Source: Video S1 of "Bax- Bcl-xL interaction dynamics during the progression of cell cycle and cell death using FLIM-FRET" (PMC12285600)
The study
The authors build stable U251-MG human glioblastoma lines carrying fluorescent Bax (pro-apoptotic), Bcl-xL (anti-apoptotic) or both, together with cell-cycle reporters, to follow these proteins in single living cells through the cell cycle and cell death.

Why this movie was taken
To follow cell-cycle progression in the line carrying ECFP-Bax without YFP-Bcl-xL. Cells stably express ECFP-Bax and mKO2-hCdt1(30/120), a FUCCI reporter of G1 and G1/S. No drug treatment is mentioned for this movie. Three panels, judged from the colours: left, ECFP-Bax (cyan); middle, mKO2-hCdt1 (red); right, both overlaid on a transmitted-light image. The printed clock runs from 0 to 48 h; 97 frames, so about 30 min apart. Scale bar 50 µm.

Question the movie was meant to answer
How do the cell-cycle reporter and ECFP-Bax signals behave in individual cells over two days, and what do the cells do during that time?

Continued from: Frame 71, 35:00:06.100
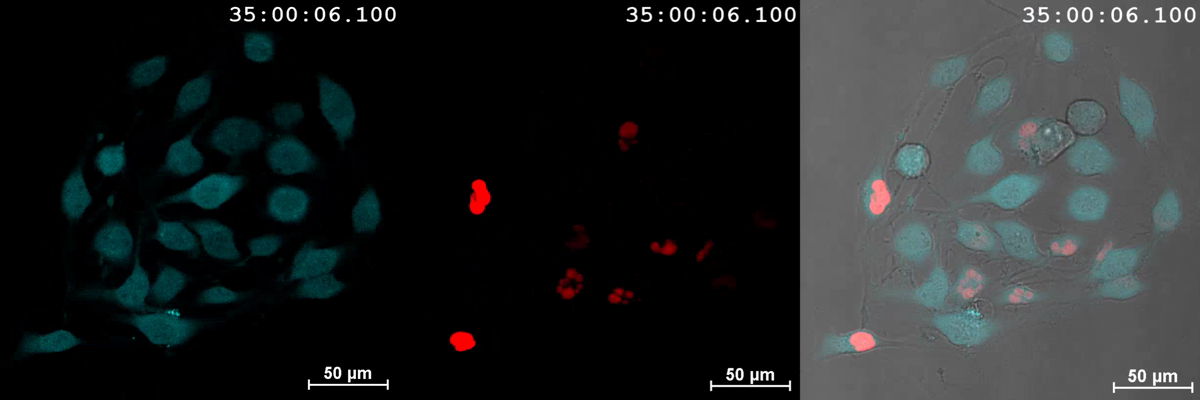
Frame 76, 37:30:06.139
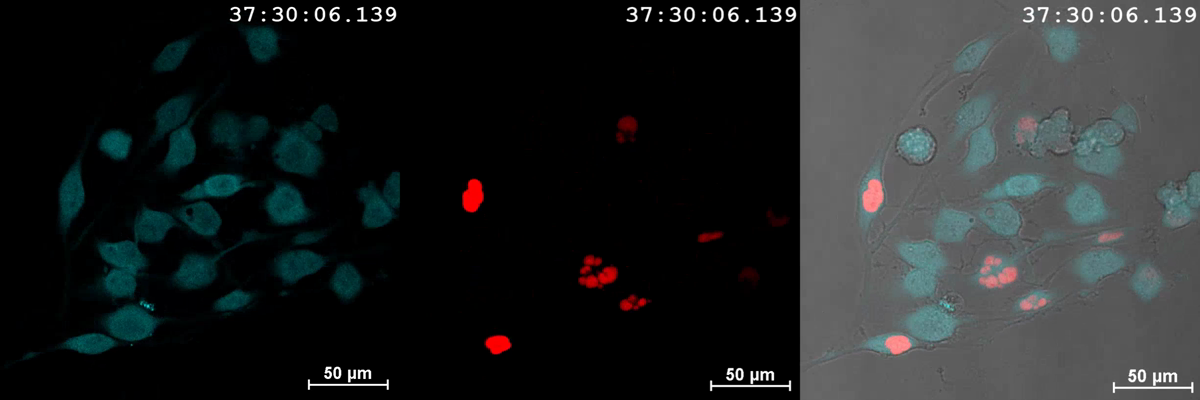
Several cells now leave mitosis, and not all of them cleanly. The sphere near the top loses its round shape by 36 h and resolves into at least two blebbed lobes by 37:30. That timing favours cytokinesis, though more than two lobes may be present, so another abnormal division is possible. Its neighbour, the cell long held round, keeps flattening into a lumpy body without a clear pair; slippage or failed cytokinesis remains likely. A right-edge cell pulls into a sphere by 35:30 and becomes knobbly by 37:30, probably dividing. The Bax-rich upper-left cell stays round with a rougher surface. Bax is diffuse in all four, arguing against death so far.

Two hCdt1-bright nuclei, probably from the multipolar division, come together from 36 h until they touch. The cells may simply overlap, or rejoin through incomplete cytokinesis, which could create a multinucleate cell. Both brighten as G1 proceeds, while the faint central cell goes dark, consistent with S-phase entry. The two left-edge cells stay intensely hCdt1-positive.

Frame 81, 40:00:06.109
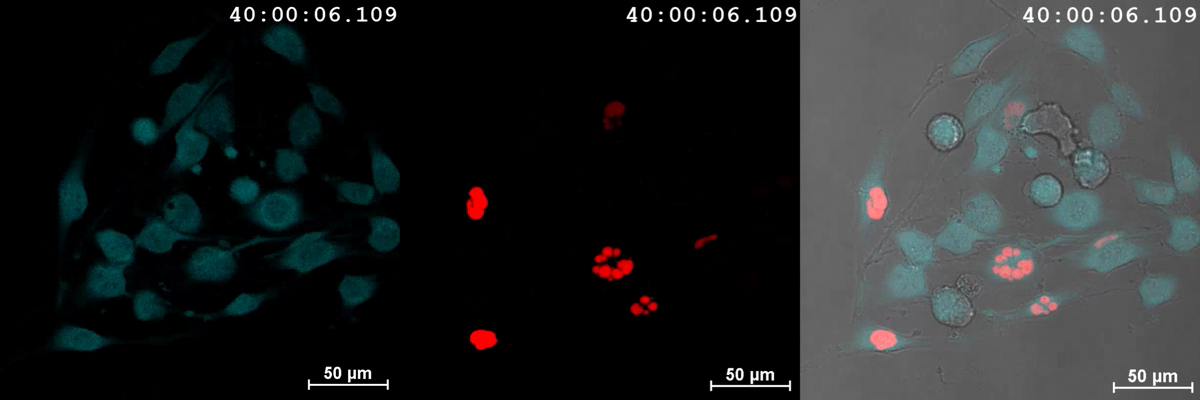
Mitotic entry keeps spreading, and rounding cells now include the corpse's longtime neighbour. It contracts into a ragged body by 39 h, then into a sphere beside bubbly debris. It lost hCdt1 by 24:30, so about 15 h of S/G2 followed by mitosis is plausible; diffuse Bax argues against a second Bax-driven death. Bright corpse clusters disappear from view by about 39 h. A central elongated cell also rounds by 38:30, while the Bax-rich upper-left sphere, undivided for about five hours, may be delayed in mitosis.

Near the top, the cell that rounded at 35 h leaves two spreading daughters with diffuse Bax by 39 h, so its blebbed lobes were cytokinesis. A brighter neighbour contracts and rounds by 40 h beside leftover refractile pieces, probably entering mitosis itself. The cell long held round becomes a refractile crescent almost devoid of Bax signal. It may be dying and leaking soluble Bax, or have lifted out of the imaged plane.

The knobbly right-edge cell gives way to two spreading cells, fitting completed division. Nearby faint hCdt1 fades in both cells of the earlier right-edge pair, perhaps after a short G1.

The two touching multipolar nuclei now form one ring of bodies inside a shared Bax outline, strengthening the case for a multinucleate cell. Both left-edge cells stay intensely hCdt1-positive.

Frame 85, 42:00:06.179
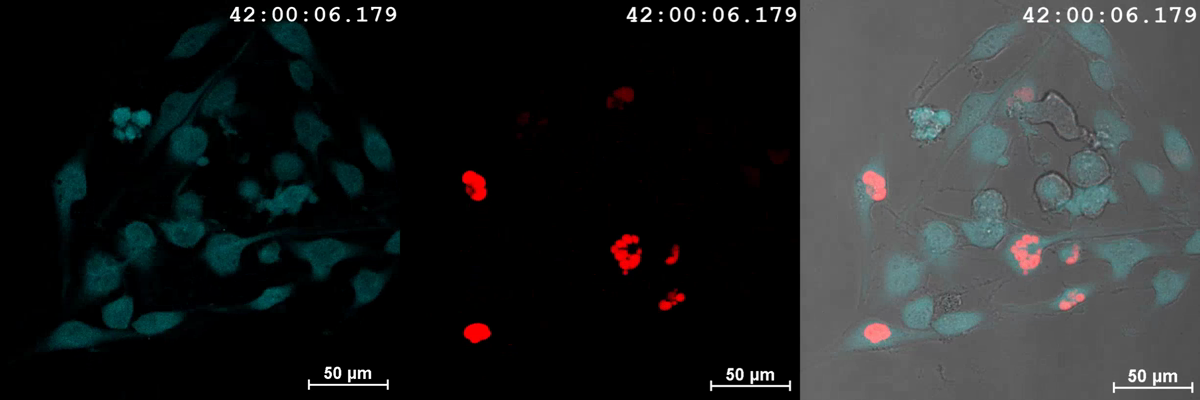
Mitosis is now yielding both normal and faulty outcomes. The corpse's former neighbour breaks into lobes by 40:30, then resolves into two spreading daughters beside the debris by 41:30–42 h, so its rounding was indeed mitotic. It cycled with diffuse Bax despite touching dead material.

The Bax-rich upper-left cell, round for about six hours, splits into a cluster of several knobbly bodies at 41 h. Faint hCdt1 then appears within the cluster. This resembles the earlier multi-way division and favours mitotic exit through multipolar or failed cytokinesis. Death after delayed mitosis remains possible: the lobes stay compact, and their brighter Bax could simply reflect thickness.

Two central cells stay round without dividing. A neighbour contracts into a ragged, Bax-bright body, and another to the left becomes two-lobed, so both may be entering or leaving mitosis. In the refractile crescent, dim diffuse Bax returns at 41–41:30 h and then drops out again. A cell that had leaked its Bax should not regain it, so movement in and out of the imaged plane is the likelier cause; the cell's fate stays open.

Two right-edge cells, probably the daughters of the division finished after 37:30, gain faint hCdt1, fitting early G1. The multinucleate ring shifts but keeps its signal, as do both left-edge cells.

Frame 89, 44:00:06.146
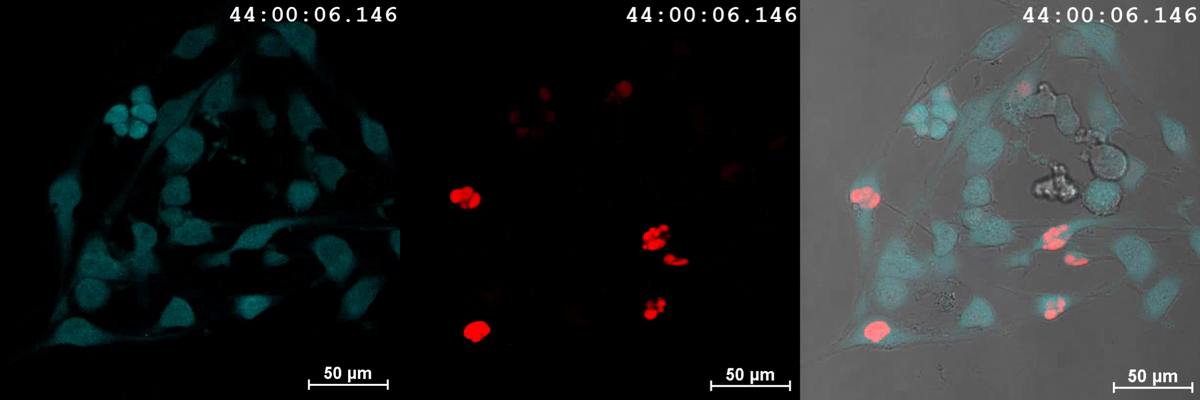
One of the round central cells is changing state, and its fate is ambiguous. It has been round since 38:30 without dividing; it becomes dense and refractile by 43:30, then breaks into a blebbed, lobed body by 44 h. Its Bax disappears from the imaged plane over the same hour. Soluble Bax could have leaked through a ruptured membrane, but a cell lifting above the plane would look the same. The sphere beside it also fades in Bax while keeping a smooth outline, and the crescent near the top shows dim, diffuse Bax again at 43:30. Death after prolonged mitosis and a delayed, abnormal division therefore both remain possible. The ragged neighbour compacts into a sphere and keeps diffuse Bax.

The upper-left cluster survives: its knobbly lobes smooth into about five rounded ones, and several faint hCdt1 patches strengthen around them, favouring abnormal mitotic exit into G1. Beside the old debris, the two daughters probably begin hCdt1 accumulation, just detectable about two hours after division. The two-lobed cell to the left of centre separates into daughters with diffuse Bax.

The multinucleate ring compacts as its cell elongates. The upper left-edge nucleus resolves into lobes and dims slightly, too little yet to establish S-phase entry.

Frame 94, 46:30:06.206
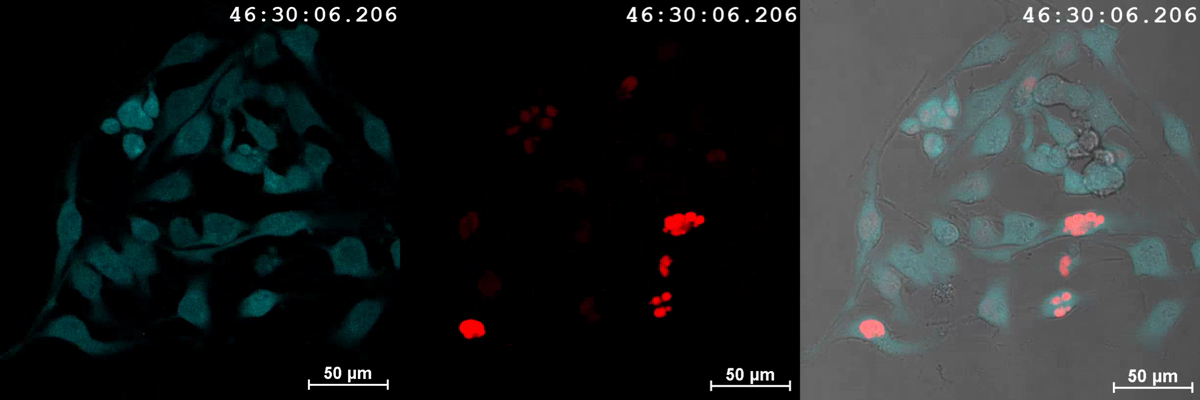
The central mitoses are now ending in living cells. The dense, blebbed body regains Bax from 44:30, breaks into Bax-filled lobes by 45 h, and the lobes flatten into spreading cells. A ruptured cell would not recover its Bax, so this was probably a mitosis held for about five hours that then split abnormally above the imaged plane. The sphere beside it also breaks into refractile pieces at 44:30, perhaps another abnormal exit. The crescent near the top flattens and shows dim domains of diffuse Bax, which argues against leakage; the refractile pieces between them could still be debris or cells not yet respread. The former ragged neighbour stays round with diffuse Bax, probably in mitosis.

Mitotic exit is now refilling G1. The daughters beside the old debris slowly gain hCdt1, and two cells left of centre, probably the daughters of the two-lobed cell, switch it on from about 45 h. The upper-left cluster begins to loosen, with hCdt1 in several separate bodies, supporting faulty division with survival.

The upper left-edge cell fades at every time point, its lobes together, so its long G1 was probably delayed rather than permanently arrested. Its lower counterpart stays bright, arguing against bleaching. The multinucleate ring stretches into a bright chain as its cell elongates.

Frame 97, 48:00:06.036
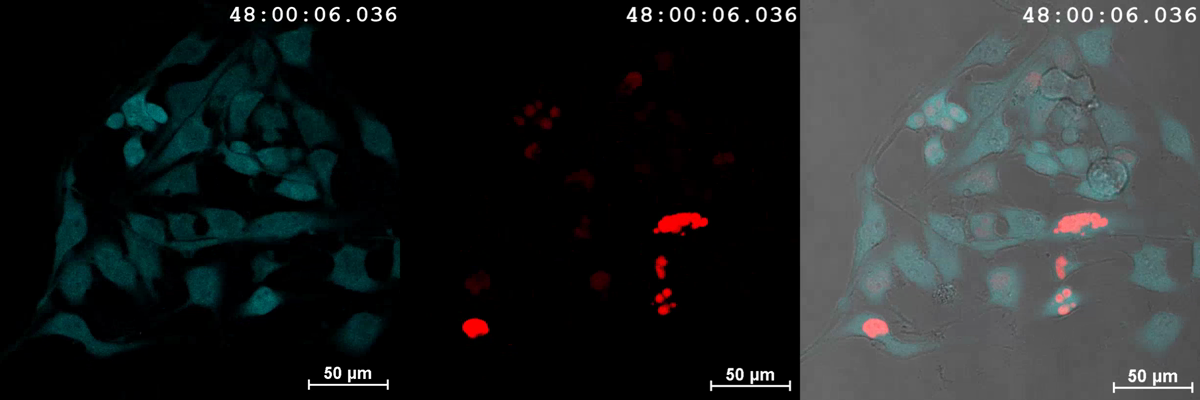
The movie ends with the population still cycling, without visible Bax clustering in the intact cells. The upper left-edge cell loses its last hCdt1 by about 47:30. Its long G1 therefore ends in probable S-phase entry, about 34 h after it switched the reporter on, while its lower counterpart stays bright and may still be delayed or arrested. A cell near the top has kept hCdt1 through the whole movie, fading only slowly, so it is probably arrested or quiescent.

The cells from the central divisions, still rounded at 47 h, flatten against their neighbours by 48 h with diffuse Bax, as expected for survivors of mitotic exit. The granular sphere beside them is the ragged cell that rounded by 43:30. It held diffuse Bax until 47:30 and dims only now as cells spread beneath it, so delayed mitosis above the imaged plane is likelier than death. The crescent near the top still keeps a sharp outline, and its fate is uncertain.

The upper-left cluster keeps hCdt1 in several separate bodies but barely spreads. The multinucleate chain lengthens, its bodies still bright together.

Over two days, extra Bax was compatible with repeated cycling and even faulty mitoses; only one cell clearly died with clustered Bax.

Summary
These glioblastoma cells build up the hCdt1 reporter in G1 and lose it as S phase begins, probably through SCF-Skp2, the ligase this fragment responds to (PMC10958192). Bax is soluble until activated, when it clusters on mitochondria and permeabilises them. The unsynchronised population kept cycling for two days with diffuse Bax in nearly every cell. Divisions ran from about 2:30 to 14:30, with daughters often regaining hCdt1 within about one to two and a half hours. From about 15 to 28 h, I saw no completed division while G1 cells lost hCdt1 one by one. Mitosis resumed at 28–31 h, starting with a probable multipolar division into four hCdt1-positive daughters, three with lobed or multi-part nuclei. From 35 h, more cells rounded and divided, some after hours-long delays; one upper-left cell produced a multi-lobed cluster at 41 h, and a central cell held round from 38:30 gave Bax-filled, spreading lobes at 45 h. One cell condensed Bax into clusters and collapsed at 13–13:30 h, and its neighbour later divided. The fate of one cell near the top, held round twice without a visible division, remains unresolved.

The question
The movie answers this partly. In individual cells, hCdt1 rises over hours in G1, falls over roughly 5–7 h at probable S-phase entry, and is absent or very faint at mitotic rounding; the 6, 12, 20–25:30 and 29–33:30 h frames show this best. Bax stays diffuse through these transitions. Its brightness changes mostly follow cell shape and, for rounded cells, whether they sit in the imaged plane. Its clear clustering accompanies one death, visible from 13 to 15:30 h, still present at 20 and 29 h, and gone by about 39 h. Meanwhile cells migrate, divide and sometimes divide abnormally. The movie lacks an S/G2 reporter, a mitochondrial marker and a parental-line control, so it cannot establish exact phases, Bax location or what ECFP-Bax causes.

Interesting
1. Abnormal mitosis is followed by survival. The 29–31 h division yields four hCdt1-positive daughters, and two probably join by 40 h. Extra centrosomes and failed cytokinesis could explain this. A companion movie (s03), shown with a YFP protein and no ECFP channel, has similar ring-shaped and lobed nuclei, so these are probably not specific to ECFP-Bax. I am fairly confident of the abnormal division, less so of the joining. Chromosome, centrosome and membrane markers, compared with parental cells, would test both.

2. G1 length varies widely. One left-edge cell holds hCdt1 for about 34 h, until 47:30, and its sister stays bright to the end. A cell near the top is hCdt1-positive for all 48 h, fading only slowly. DNA damage or p53-independent p21 induction could delay or arrest them (U251 carries mutant p53, PMC6406555). The variation is clear, the cause speculative. Tracking p21, CDK2 activity and γH2AX, with reduced illumination, would help.

3. Bax clusters in one hCdt1-dark cell without visible spread to its neighbours. This suggests a cell-specific trigger, such as high Bax or low anti-apoptotic protein. Clustering is convincing; its trigger is unknown. A mitochondrial marker, caspase reporter and endogenous Bcl-xL/Mcl-1 measurements could test this.

